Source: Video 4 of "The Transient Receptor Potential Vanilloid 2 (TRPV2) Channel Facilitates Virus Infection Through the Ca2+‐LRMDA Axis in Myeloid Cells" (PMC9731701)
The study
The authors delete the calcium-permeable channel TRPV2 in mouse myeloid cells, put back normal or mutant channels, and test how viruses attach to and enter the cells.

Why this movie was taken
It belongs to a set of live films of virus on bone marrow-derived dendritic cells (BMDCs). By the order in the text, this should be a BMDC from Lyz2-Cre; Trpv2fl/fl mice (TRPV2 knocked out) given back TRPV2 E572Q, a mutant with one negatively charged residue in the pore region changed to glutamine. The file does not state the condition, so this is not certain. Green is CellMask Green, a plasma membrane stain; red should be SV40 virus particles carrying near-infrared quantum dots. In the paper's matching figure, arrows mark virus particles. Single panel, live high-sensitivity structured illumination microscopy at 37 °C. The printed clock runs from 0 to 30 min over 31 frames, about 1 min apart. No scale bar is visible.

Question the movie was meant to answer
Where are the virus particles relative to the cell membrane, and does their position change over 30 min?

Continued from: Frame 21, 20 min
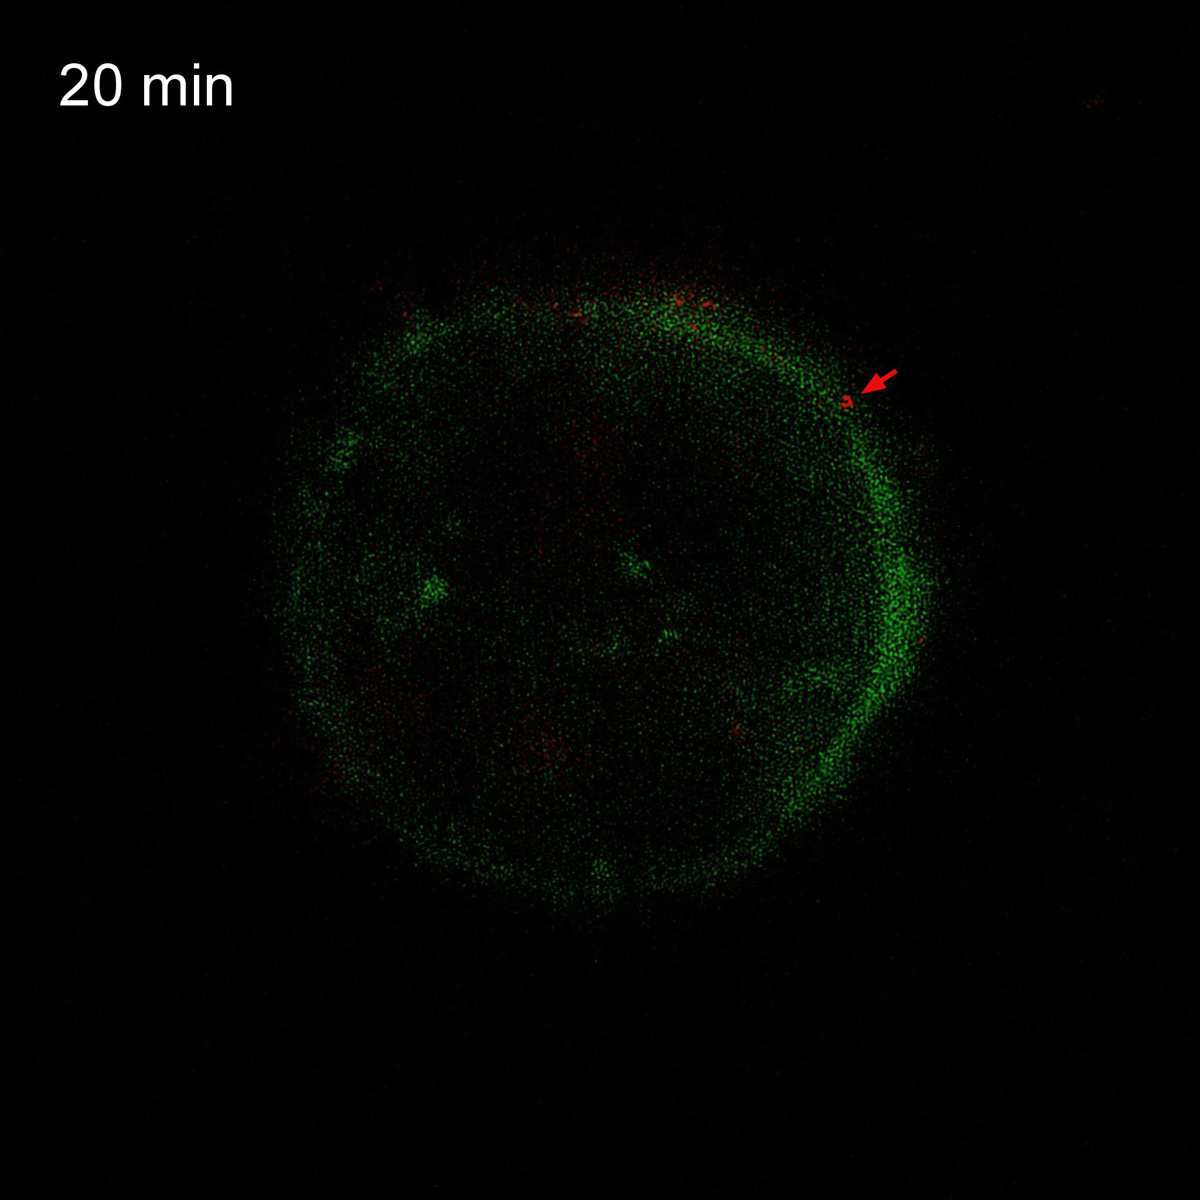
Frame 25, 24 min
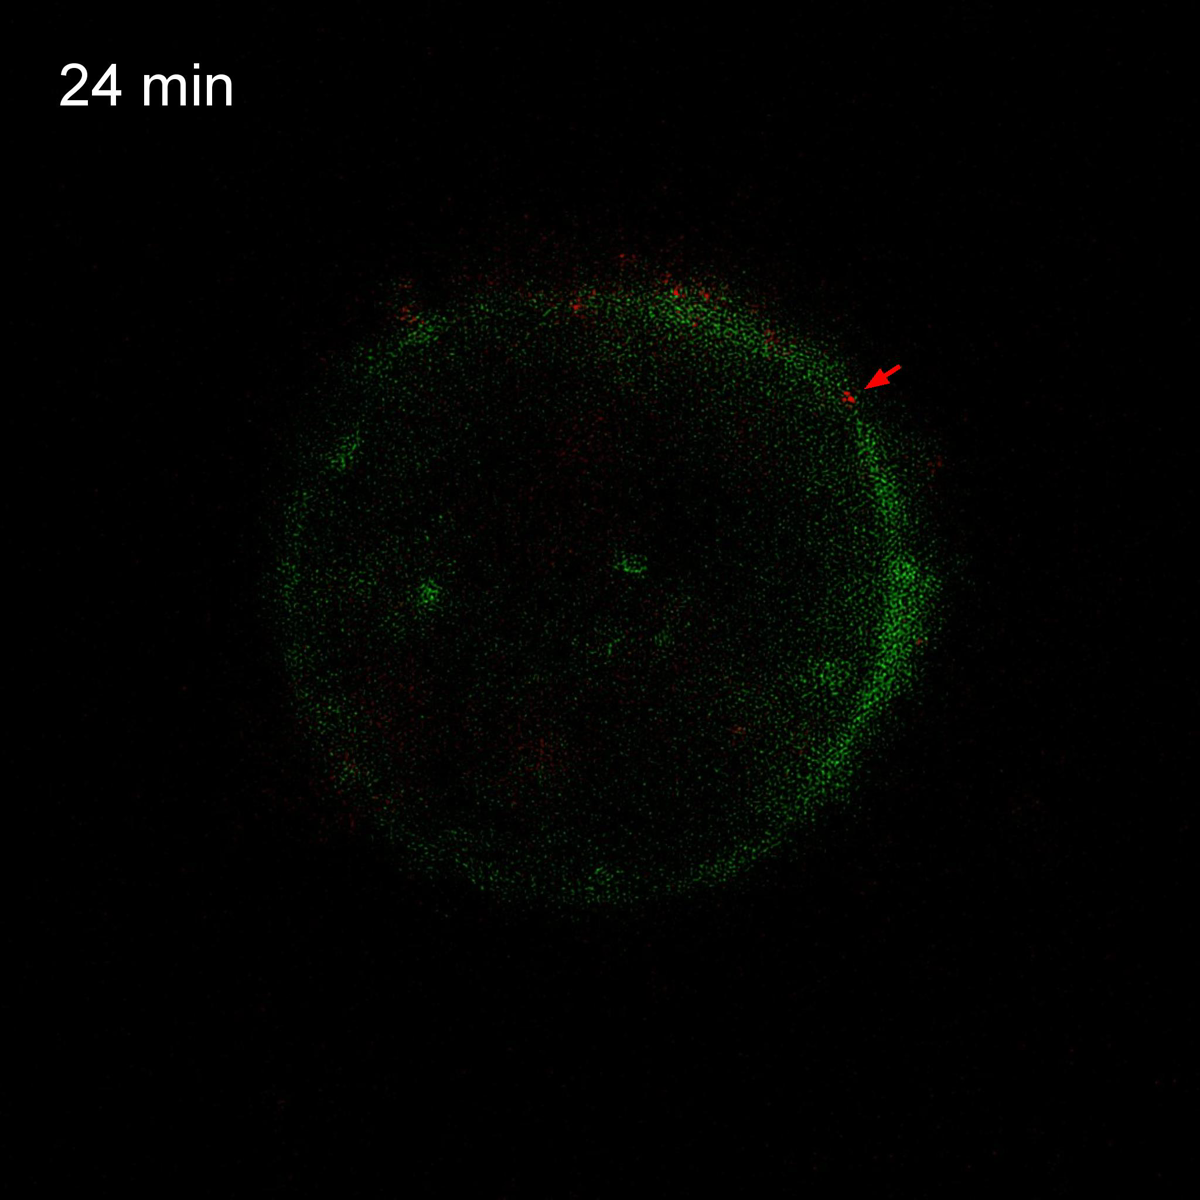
The dendritic cell still holds the marked SV40 particle at its rim at 24 min, with no inward progress. The particle's signal falls back by 21 min, is compact at 23 and splits into two points again at 24. Such fluctuation fits quantum-dot blinking or a focus change at least as well as a second virus, and does not settle it. Its last shift is slight and outward, within the earlier jitter.

The punctum between the main group and the marked particle, and the cluster on the far shoulder, are still at sites held for many minutes, so they show stable association rather than spread along the surface. Total virus signal on that side does rise by roughly a fifth at 23 and 24 min, from new binding or better focus. Another spot just outside the rim appears at 21 min, stays through 23 and is fainter at 24. It is the third to linger within a few percent of the cell's width of the same place, which strengthens the case for weakly stained membrane there, whereas spots farther away each show in only one frame.

The cell's section is now about 2% wider than at the start. The interior spot stays fixed, and no surface particle is seen moving to it. If this is the E572Q cell, attachment is supported but uptake remains undemonstrated.

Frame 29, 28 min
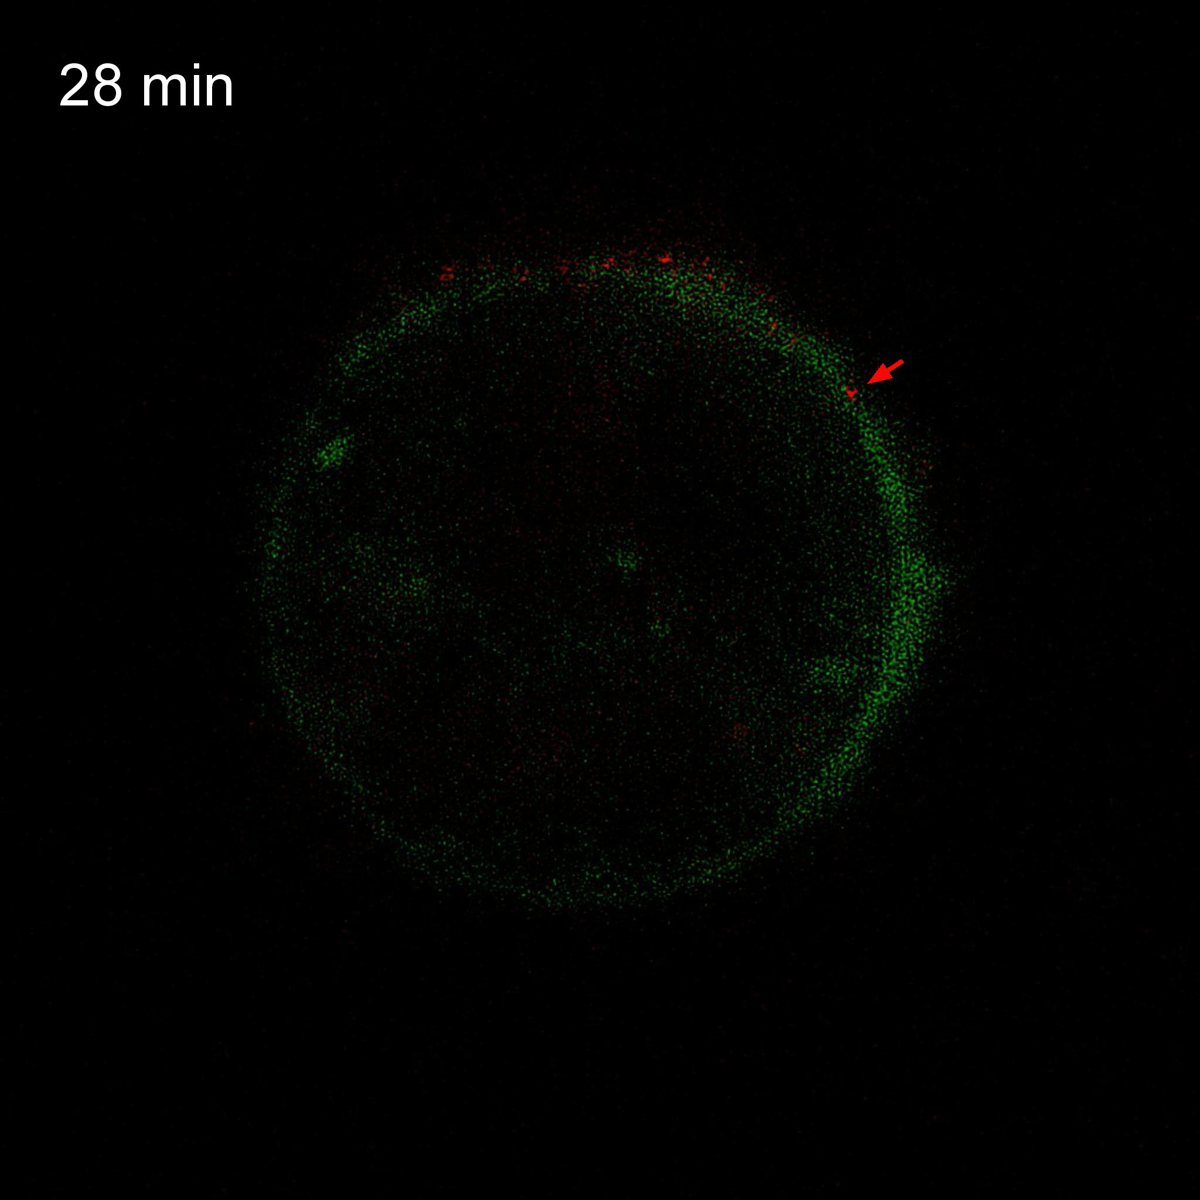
The dendritic cell's virus-bearing membrane shifts outward by about a twenty-fifth of the cell's width between 24 and 28 min, and the adjoining weakly stained flank moves out nearly as far, while the other sides move little. The brightest SV40 punctum stays at the outer edge of that membrane from 25 to 28 min. Virus simply lying near the cell would not follow the membrane, so this is the best evidence so far that the puncta are bound.

The cell may be swelling, spreading or rolling. A focus change could also widen the section, but the same small puncta and the rim stay sharp as it does, which argues against a large one. Some CellMask patches inside blur while others near the rim sharpen, so tilt or reshaping is likelier than a uniform shift. Virus signal on that surface rises further and more puncta line it, though whether by new binding or by bound virus entering the section remains unproven.

The marked particle stays compact on the rim and drifts slightly outward with the membrane, with no entry visible. The interior spot persists but looks broader, while the diffuse patch weakens. That makes out-of-focus signal a likelier source for the patch than a fixed endosomal store.

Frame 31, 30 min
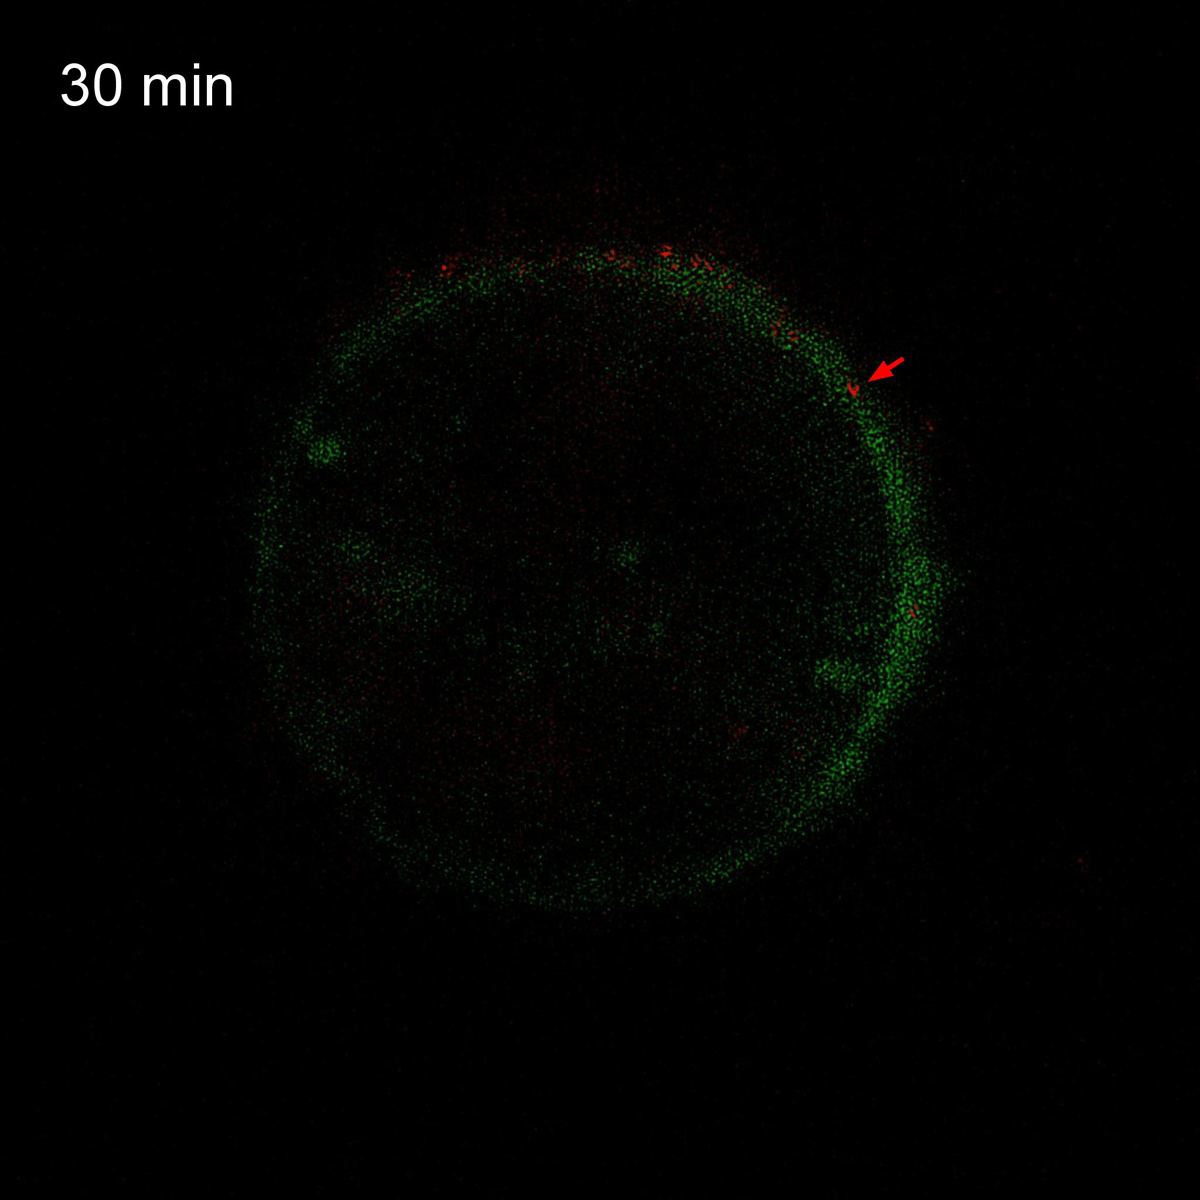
The dendritic cell ends the movie with the marked SV40 particle still on its rim, so this virus stays attached for 30 min without detectable entry. Its last shift is slight and outward, along with the nearby membrane, so its depth below the outer edge has hardly changed since the start. The brightest neighbouring punctum also keeps to the outer edge of the rim as that surface moves out a little more, which strengthens the case for binding.

The CellMask outline widens further on the virus-bearing side and on the weakly stained flank, and the section is now about 8% wider than at the start. The widening began gradually on other sides before the late bulge, so it is not purely local; swelling or reshaping is likely, though some focus change cannot be excluded. CellMask itself has faded to about a third.

A spot within the thickly stained rim is brightest at 30 min, but weaker signal appeared within a few percent of the cell's width of it at 15, 18, 26 and 27 min, so virus may have been there already. Spots have also come and gone in the fringe outside that flank, where one shows again now. The interior spot stays fixed, its origin unresolved.

If this is the E572Q cell, the mutant channel is compatible with stable attachment. It does not show that entry is blocked: SV40 uptake is often slower than this in other cells, and a shallow pit remains possible.

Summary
SV40 probably binds through its VP1 capsid protein to ganglioside GM1, and in other cells membrane bending and vesicle uptake follow. Here the dendritic cell holds the marked particle at its CellMask rim from 0 to 30 min. The particle shifts by about a hundredth of the cell's width between notes, and its depth below the outer edge shows no lasting change, so it behaves as tethered virus. Puncta along the neighbouring surface occupy several fixed sites from the first minutes. Virus signal there stays nearly level until about 22 min, then rises by roughly two fifths by 30 min, from new binding or bound virus entering the section. The brightest punctum stays at the outer edge as that membrane moves outward from 25 to 30 min, which supports attachment. Spots just outside the rim linger for minutes and fade, but three in turn use nearly the same place, suggesting weakly stained membrane that leaves and re-enters the section. One interior spot is faintly detectable from 1 min and never moves or is seen arriving. TRPV2 activity and calcium are not reported, so their part in this behaviour remains unseen.

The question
The movie answers this partly. The clearly resolved virus is mostly at or just outside the membrane, and the marked particle remains on the rim at every minute without detectable entry. Its small movements go inward, outward and along the rim, and bound puncta move with the surface at 25 to 30 min. Cells in other films of the set show large interior virus-channel clusters from their first frame, so a comparable store would have been visible here, and clock zero may not be when virus was added. The interior spot prevents a claim that all virus is outside, but it was there too early to be uptake followed in this film. One optical section cannot separate surface binding from a shallow pit or a newly sealed vesicle, and CellMask fades to about a third. If this is the E572Q rescue, attachment is compatible with the mutant, but one cell without matched controls cannot show restored binding or blocked entry.

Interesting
1. Virus gathers mainly along one side of the cell, while the thickly stained flank carries only a few weak, recurring spots. Local gangliosides, cortical actin or uneven virus delivery could explain this. The asymmetry is clear from the first minutes but its cause is not; GM1 and actin imaging in three dimensions across many cells would test it.

2. The marked particle lies in a weakly stained stretch of rim at 0, 8 and 24 min, less obviously at 30. This could be a pit, a tilted fold or a membrane patch that takes up little dye. Confidence in a pit is low; correlative electron microscopy, or an antibody reaching only exposed capsid, would test it.

3. The cell's section widens by about 8%, creeping on some sides from about 12 to 16 min and fastest from 24 to 30 min. Small bound puncta and the rim stay sharp, which favours swelling or reshaping over a large focus drift, and a cell in another 30 min film of the set also widens. TRPV2 contributes to stretch responses in sensory neurons (PMC6235947), but nothing here ties it to this change. Volume and calcium imaging, with and without virus, in normal, knockout and mutant cells would test it.

